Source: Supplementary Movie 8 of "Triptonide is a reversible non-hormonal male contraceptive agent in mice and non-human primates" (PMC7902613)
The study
The authors give mice and cynomolgus monkeys daily oral triptonide, a compound purified from a Chinese medicinal herb, and examine sperm, testes, hormones, general health and fertility during dosing and after it stops.

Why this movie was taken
It is part of the 8-week monkey test. It shows ejaculated sperm from adult male cynomolgus monkeys given triptonide at 0.1 mg/kg body weight once a day by mouth for 8 weeks. A separate movie shows sperm from vehicle-treated controls. In the methods, semen was collected by electrical stimulation under anaesthesia, kept at 37 °C for 30 min, diluted in sperm culture medium and examined in a counting chamber; the movie's own preparation is not described separately. It is a single field of view. No stain or fluorescent marker is described for it, so the green should not be read as a reporter. There is no printed clock or scale bar; frame interval and magnification are not given.

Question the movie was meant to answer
What do sperm from monkeys treated for 8 weeks look like, and how, if at all, do they move?

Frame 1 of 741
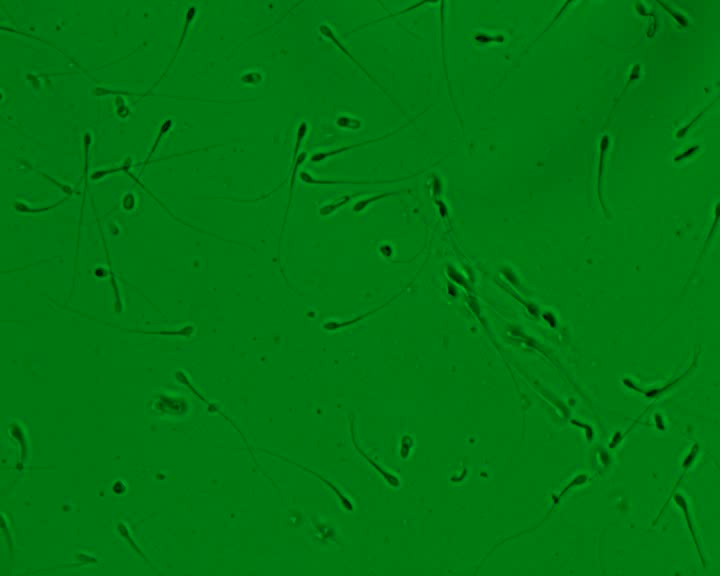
These are ejaculated macaque sperm, each built to carry a condensed nucleus to an egg. Behind the head and neck lies a thicker midpiece, where mitochondria wrap the axoneme, followed by the long, thin principal piece. In a healthy sperm, dynein motors slide the axoneme's microtubules to send bends down the tail, using ATP from glycolysis and mitochondria. This machinery is assembled in the testis during spermiogenesis, when most of the cytoplasm is also shed, and motility matures in the epididymis. The movie asks whether sperm produced during eight weeks of triptonide can still build and drive that tail.

Sperm are still being made and released, since dozens fill this field, but many look abnormal. At least two carry a dense knob where the midpiece meets the thinner tail, one in the open field and one just beyond the end of the aligned strand; each knob is probably retained cytoplasm or a tight fold. Other sperm are sharply bent, and several are short bodies with no visible tail, which could be folded, broken or simply out of focus. On one side, sperm lie in a loose, aligned strand, perhaps caught in seminal coagulum. Many tails are straight or gently curved, but a single frame cannot show whether they beat, and ordinary semen also contains some misshapen sperm.

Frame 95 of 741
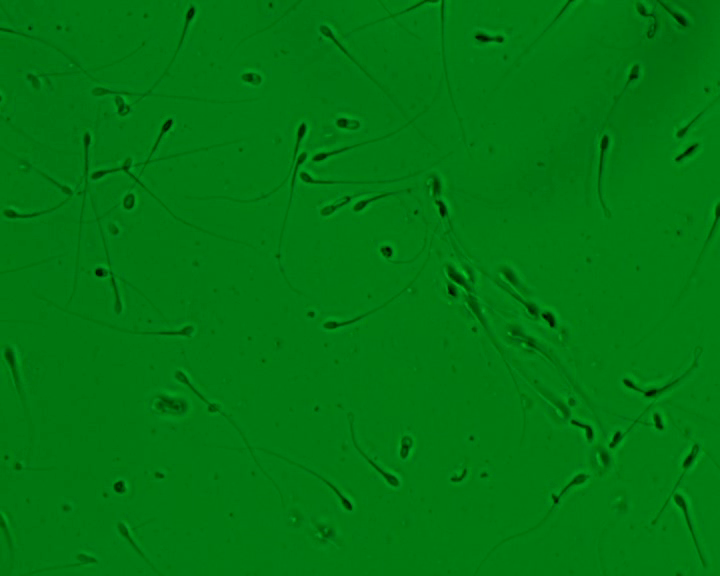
Nearly all these sperm fail to swim, but one near the edge of the field still drives its tail hard. It advances head-first by about one and a half lengths of its head and midpiece. Its flagellum hooks to one side and straightens again, over and over, roughly every four to six frames, and it hardly ever bends to the other side. This one-sided beat carries it along a gently curving path that turns toward the hooks. Rhythmic bending with forward travel argues against fluid drift, so the cell probably retains ATP and dynein-driven sliding, with one phase of the stroke weak or missing.

A second sperm, beside the crossed group, is beating weakly. Its tail bows and flattens by several times more than the jitter in still tails nearby, while its head creeps forward by about half a head length. Beyond the aligned strand, a sharply bent sperm rocks its tail feebly while its head stays put, probably a weak twitch.

The other sperm, including many with long, normal-looking tails, keep almost the same position and tail shape, so their flagella are probably inactive. A faulty axoneme, poor energy supply, failed maturation or cell death could explain this, and some may be stuck to the glass. The treated sperm are thus mostly, but not all, immotile here.

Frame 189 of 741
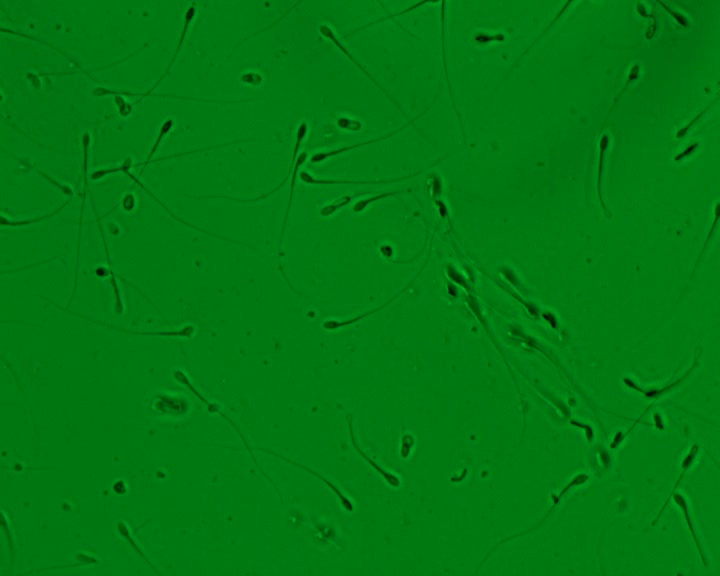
The hooking swimmer leaves the field head-first, still beating as it goes. Its head and midpiece cross the edge early in the interval, and the curved tail that follows keeps bowing and flattening until only a faint stretch of thin principal piece is left. Losing this cell from view does not mean it stopped.

The sperm near the crossed group keeps creeping head-first, by less than half a head length, until its head reaches the edge. Its head and midpiece tilt up and level out again and again as the tail behind them bows and flattens, while its neighbours stay put. That repeated shape change is beating, not a passive tug. So much bending for so little travel suggests a weak, shallow stroke, or a cell held back by the tails it lies among.

The rest, apart from the feebly rocking bent sperm, hold position and shape. Their persistent stillness makes a brief pause between beats less likely, though it cannot separate a defective axoneme from lack of ATP, cell death or sticking to the glass.

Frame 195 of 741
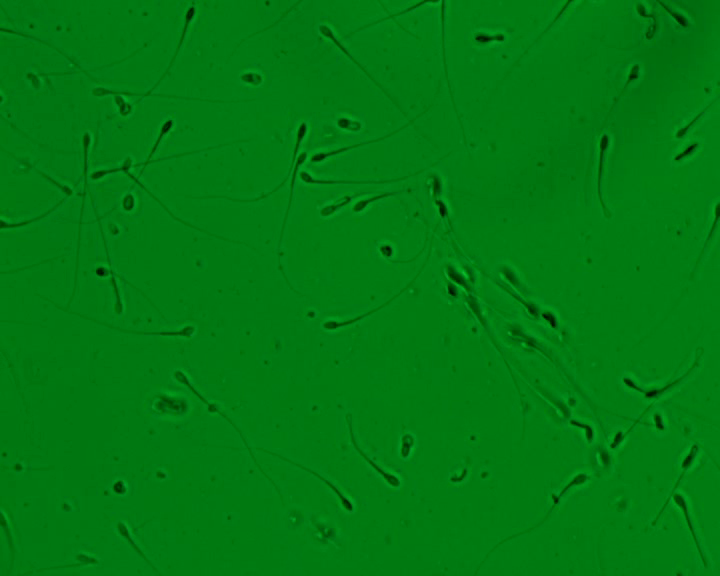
Most of these flagella stay inactive over this very short interval: their heads keep their places and their tails keep the same bends. That includes the open-field sperm with the dense knob, whose long principal piece looks intact yet passes no wave. So few frames add little to the case for immotility, since a slow or intermittent beat could be missed.

The creeping sperm near the crossed group is an exception. It makes no clear further progress, but its strongly bowed midpiece flattens, which continues the weak beating seen earlier and shows that its flagellum can bend without carrying the cell far. The faint principal piece at the edge, where the hooking swimmer left, also seems to shift its curve slightly. That would fit a tail still beating behind a head that is out of view, but it is too faint to be sure.

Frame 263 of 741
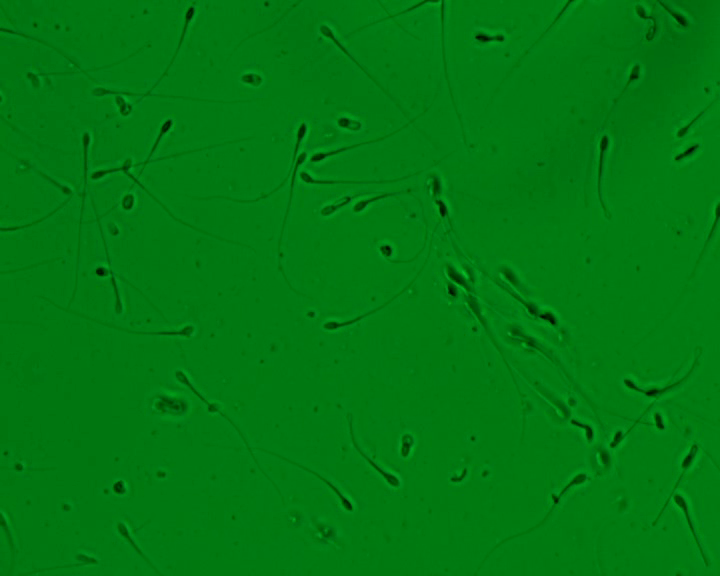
Weak beating persists in the creeping sperm beside the crossed group. Its head slips out of view as it moves slightly along its own axis, and the midpiece and tail left in view keep bowing and flattening over a range far wider than the jitter of its neighbours' tails. Its dynein must therefore still be cycling, which rules out passive tugging as the main cause. The faint principal piece left by the earlier swimmer is no longer discernible, consistent with that cell having moved on.

Most other flagella remain inactive, with straight, curved and folded tails holding their shapes and passing no waves. Small free specks shift in the fluid while the sperm keep their places, so many cells are probably attached to the glass or to one another. Attachment could hold a head in place, but a free, working tail should still bend, as the creeping cell's does. The unchanged tails are therefore the stronger evidence for immotility, though they do not reveal whether the axoneme, its ATP supply or cell survival has failed.

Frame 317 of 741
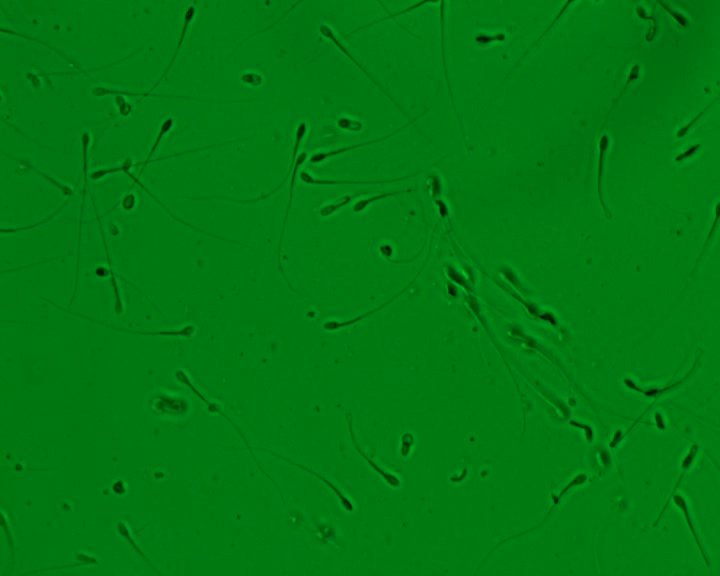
No cell swims over this interval, but two flagella are still working weakly. The part of the creeping sperm that remains in view bows and flattens repeatedly without any clear further advance, so it is beating almost on the spot. Beyond the strand, the sharply bent sperm with a dense fold at the end of its midpiece rocks its tail slightly while its head stays fixed. Its neighbours' tails move far less, so this is probably a feeble twitch of a flagellum whose fold or attachment keeps it from swimming.

The other tails pass no waves. In the aligned strand, the heads, bent midpieces and trailing tails keep their places. Coagulum could tether such cells together, but well-separated sperm outside the strand are just as still, so entanglement alone cannot explain the immotility.

The curved tails also keep their curves. A relaxed, free flagellum would be expected to spring back toward its resting shape, so these bends are probably built in or held by attachment. In other sperm, loss of ATP can lock dynein onto the microtubules and freeze a bend, but this movie cannot test that here.

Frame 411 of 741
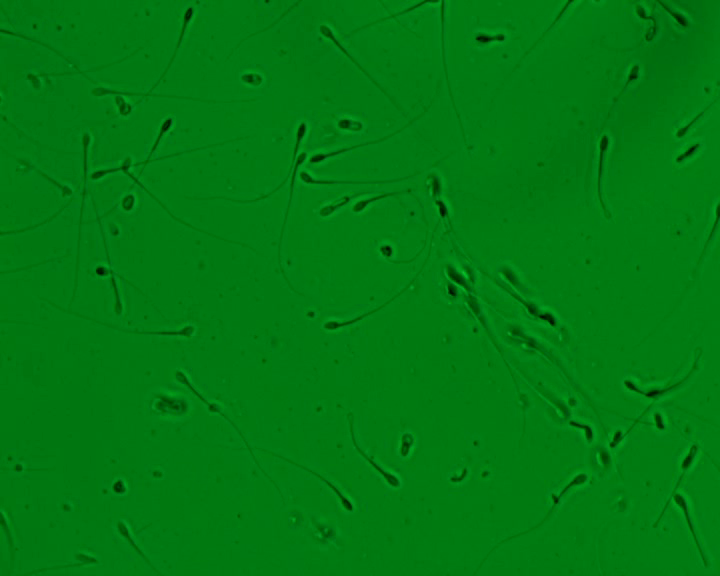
Weak beating continues in the creeping sperm near the crossed group, whose tail keeps bowing and flattening. The cell advances again: the end of its thicker midpiece, still in view at the edge early on, slips out and leaves only the thin principal piece. It has now kept up a beat through every part of the movie so far, so its axoneme and ATP supply work, even if they move it very little. The bent sperm beyond the strand still rocks feebly.

The rest show no detectable beating, and the aligned strand and most isolated sperm keep their places and tail shapes. Tiny free specks wander separately between the cells, so the surrounding fluid is not a set gel. Gelled semen is therefore unlikely to be what stops the well-separated tails, though individual cells may still be stuck to the glass or held within the strand.

From other work, a macaque sperm takes roughly six weeks to form and then about another week or more to pass through the epididymis. Eight weeks of dosing therefore probably covered most or all of these cells' development. That timing fits damage during tail assembly, epididymal maturation or both, but stillness alone cannot tell these apart from energy failure or death. The long, smooth tails on many cells suggest that flagella can grow out without being able to beat.

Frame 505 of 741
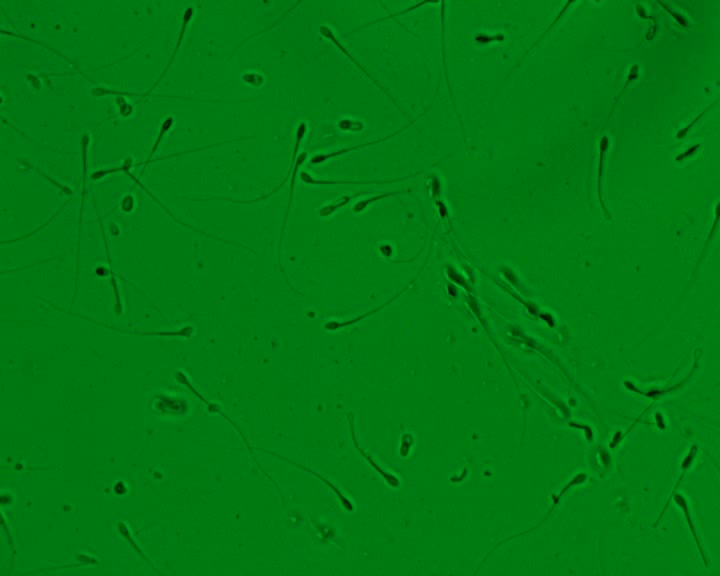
A small dark body the size of a sperm head comes into view late in the interval, at the same edge where the hooking swimmer left but well behind its exit point, while its neighbours stay still. Its sudden arrival would fit a swimming sperm, and the earlier swimmer's curving path could have carried it round out of view and back. No beating tail can be seen yet, so a new sperm, a drifting body or a detached head is also possible.

The creeping sperm near the crossed group keeps beating. Only its thin principal piece is left in view, and this still bows and flattens while its whole arc shifts a little further in the direction it has been moving. The other flagella, including the open-field sperm with the knob, the aligned strand and most isolated sperm, keep their places and pass no bends along their tails.

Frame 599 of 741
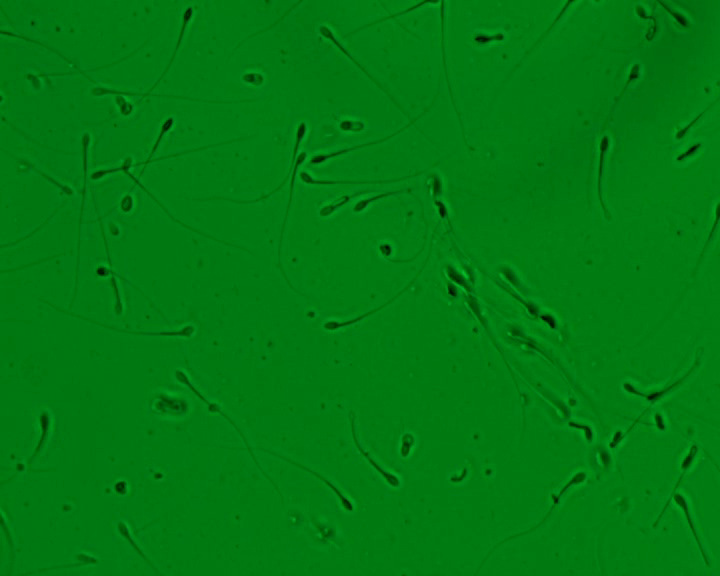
The small body at the edge proves to be a swimming sperm. It advances into the field by nearly two lengths of its head and midpiece, and a long, beating tail follows it in. Its flagellum hooks to one side and straightens, again and again, with hardly any bend to the opposite side, while the small body it passes and the open-field knobbed cell stay put. At least one axoneme therefore still works and has enough ATP, but its stroke is lopsided.

The hooks turn the cell steadily, so its path curves toward the side it bends to, with the same sense and a similar tightness as the earlier swimmer's. This is probably the earlier cell coming round again on a roughly circular course, and it should not be counted as a new motile sperm. In mouse sperm that do not roll, an asymmetric beat likewise gives circular tracks (PMC4354980).

Its progress is modest for so many strokes, because much of each one goes into turning. The same fluid supports swimming here, so the medium alone does not explain why nearly all other flagella stay still. The defect more likely lies in the cells or their attachment.

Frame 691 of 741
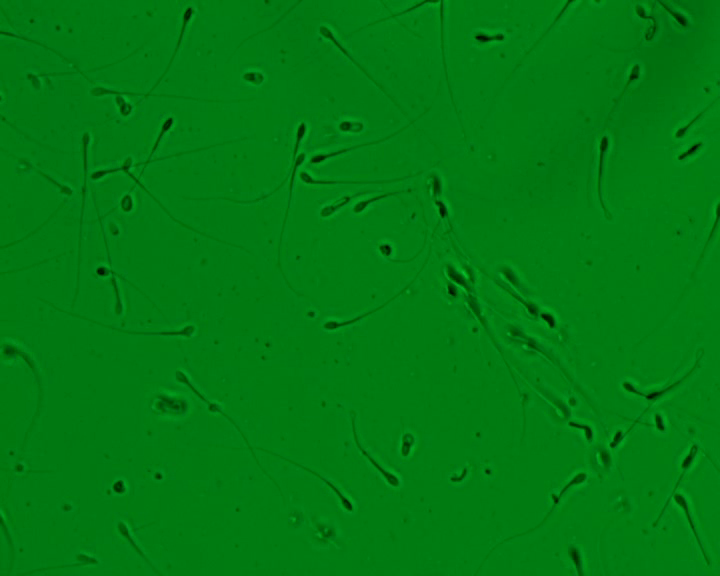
The circling sperm keeps up its lopsided beat and moves on by more than the length of its head and midpiece. Its flagellum straightens and then hooks, always to the same inner side, on nearly every stroke, and its averaged path keeps curving back toward the edge at a steady pace. Its dynein-driven sliding is probably asymmetric, which steers the cell round instead of pushing it straight. In other sperm, raised calcium can cause such asymmetry, as can a structural defect, and this movie cannot tell them apart. The track nearly repeats that of the first swimmer, which strengthens the case that it is the same cell.

At the very end, another swimmer probably arrives. A head enters at the far edge below the second knobbed sperm, the one beyond the end of the strand, leading with its tail behind, while its neighbours stay still. The circling sperm remains in view across the field, so this must be a different cell. Its sudden arrival suggests faster travel, but drift cannot be excluded until its tail is seen to beat.

The creeping sperm's tail still bows and flattens near the crossed group, though it no longer gains ground. The other flagella pass no clear waves, apart from the feeble rocking of the bent sperm, so motility survives in only a few treated cells.

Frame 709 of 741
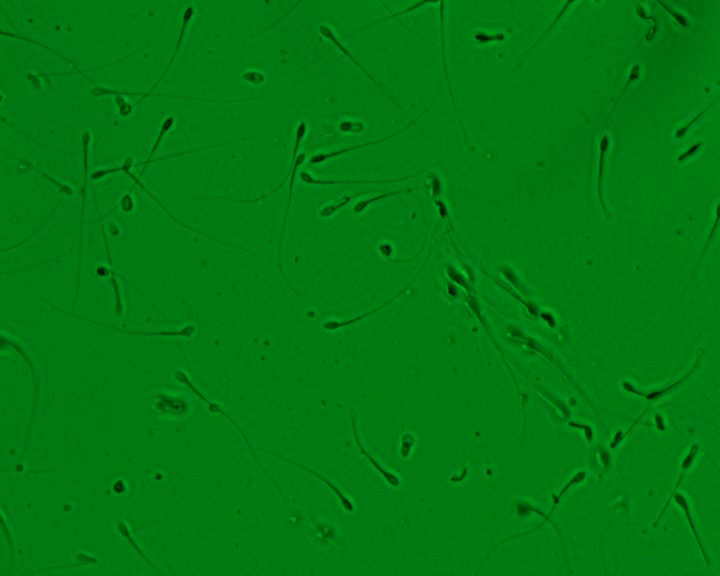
The new sperm is swimming under its own power, and fast. Its head swings from side to side as it advances past the second knobbed sperm, covering more than the length of a head and midpiece, and its curved tail is now visible behind it. With its neighbours still, these swings and turns rule out simple drift and imply alternating dynein activity along the axoneme. The wide swings waste part of each stroke on yaw, so its path zigzags. Its blurred head suggests it swims at a different depth from the immotile cells, probably free of the glass.

The circling sperm goes on hooking its flagellum to the inner side and straightening it, in several strokes, at about the same pace as before, until its head reaches the edge. Its beat is still one-sided, so the two swimmers drive their tails differently.

The creeping sperm keeps beating weakly on the spot, so at least three treated cells still have working flagella. Most other tails, including that of the knobbed cell beside the new swimmer, pass no waves.

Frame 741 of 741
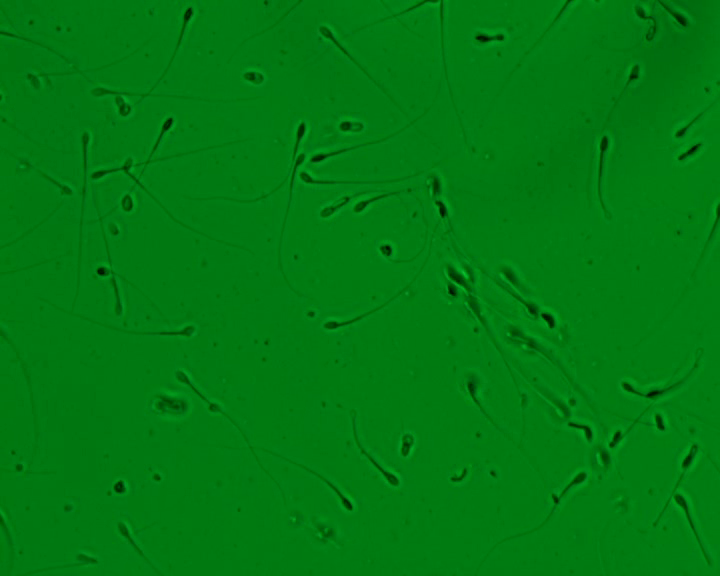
The new swimmer keeps beating strongly and covers more than two head-and-midpiece lengths, leaving the second knobbed cell behind and drawing alongside the aligned strand. Frame for frame, it gains ground about four times faster than the circling sperm did. Its head and midpiece swing to one side, hook over to the other, straighten, and repeat, so dynein is probably active in turn on opposite sides of its axoneme. That differs from the circling sperm's one-sided hooks and explains why this cell keeps heading across the field instead of turning round. Its head also sharpens and blurs within these swings, so the cell is probably rolling or tilting in depth. The circling sperm's tail still bows and flattens as it slides out at the edge, once more near where the first swimmer left.

The creeping sperm beats on the spot. The strand and most isolated sperm still pass no waves, so the movie ends with two swimmers and one weak beater among dozens of inactive, often misshapen sperm. Dosing has probably crippled motility without abolishing it. In the companion vehicle-control movies from weeks 5 and 8, most sperm in a crowded field keep moving, which supports that reading, though one field cannot prove it and the underlying fault remains unseen.

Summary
A sperm swims when dynein, fuelled by ATP, slides the axoneme's microtubules and sends bends down the tail. In this sample nearly all flagella are inactive. From frame 1 to frame 741, dozens of cells keep their places and tail shapes, including many with long, smooth tails. Others are bent, folded or apparently tailless, and some lie in an aligned strand. Small particles wander separately between the cells, so gelled semen probably does not explain the stillness.

A few cells differ. One swimmer hooks its tail to one side and straightens it while advancing along a curve; its head leaves soon after frame 95. A swimmer with the same one-sided beat enters near frame 501 and follows almost the same curve until its head reaches the edge near frame 709, so it is probably the same cell circling. A second, faster swimmer enters near frame 689, bends its tail to both sides and reaches the strand by frame 741. A third sperm, near the crossed group, beats weakly throughout: it creeps until its head and midpiece leave view, then its tail beats nearly on the spot. A sharply bent sperm beyond the strand probably twitches. At least three axonemes therefore still work. Real durations and speeds are unknown.

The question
After eight weeks of dosing, sperm are present but mostly immotile, and many look misshapen. Frames 1, 195, 411, 599 and 741 show the same still tails. Motility is not abolished: two cells swim (frames 1–100 and 501–741) and a third beats weakly, and one of the swimmers bends almost only to one side.

The movie answers the descriptive question clearly for this field, but only partly for the treatment. In the companion vehicle-control movies from weeks 5 and 8, most sperm keep moving. In the week-5 triptonide movie, moving and stationary sperm are mixed. Both comparisons fit a treatment effect, but sperm density and image scale differ and each is a single field. There are no morphology counts, calibrated speeds or viability stain. It cannot show how triptonide would cause the defects, whether still cells are dead or attached, or whether the sample is fertile.

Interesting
1. Motility is graded among the few active cells and absent in the rest: one cell swims fast, one circles, one beats nearly on the spot and one probably twitches, while most neighbours show no beat. Germ cells may differ in exposure or stage, or the still cells may be dead or stuck. The contrast is clear, the cause unknown. Viability staining, then adding ATP to demembranated sperm, would separate death, energy failure and a broken axoneme.

2. The first swimmer hooks to one side in both appearances and turns toward that side, whereas the second bends both ways. An asymmetric beat in a sperm that does not roll gives circular tracks in mouse sperm (PMC4354980). Raised calcium, uneven dynein activity or a structural fault could explain the asymmetry. Confidence in the asymmetry is good, in its cause low. High-speed flagellar tracing with calcium imaging would test it, alongside controls.

3. At least two sperm carry a dense knob where midpiece meets principal piece, and others are sharply bent. The knob may be a retained cytoplasmic droplet or a tight fold. In mice lacking Spem1, faulty cytoplasm removal goes with bent sperm heads (PMC11006775, citing the original work), so a related fault is possible here. Confidence is low. Electron microscopy of testicular, epididymal and ejaculated sperm could show what it is and where it arises.

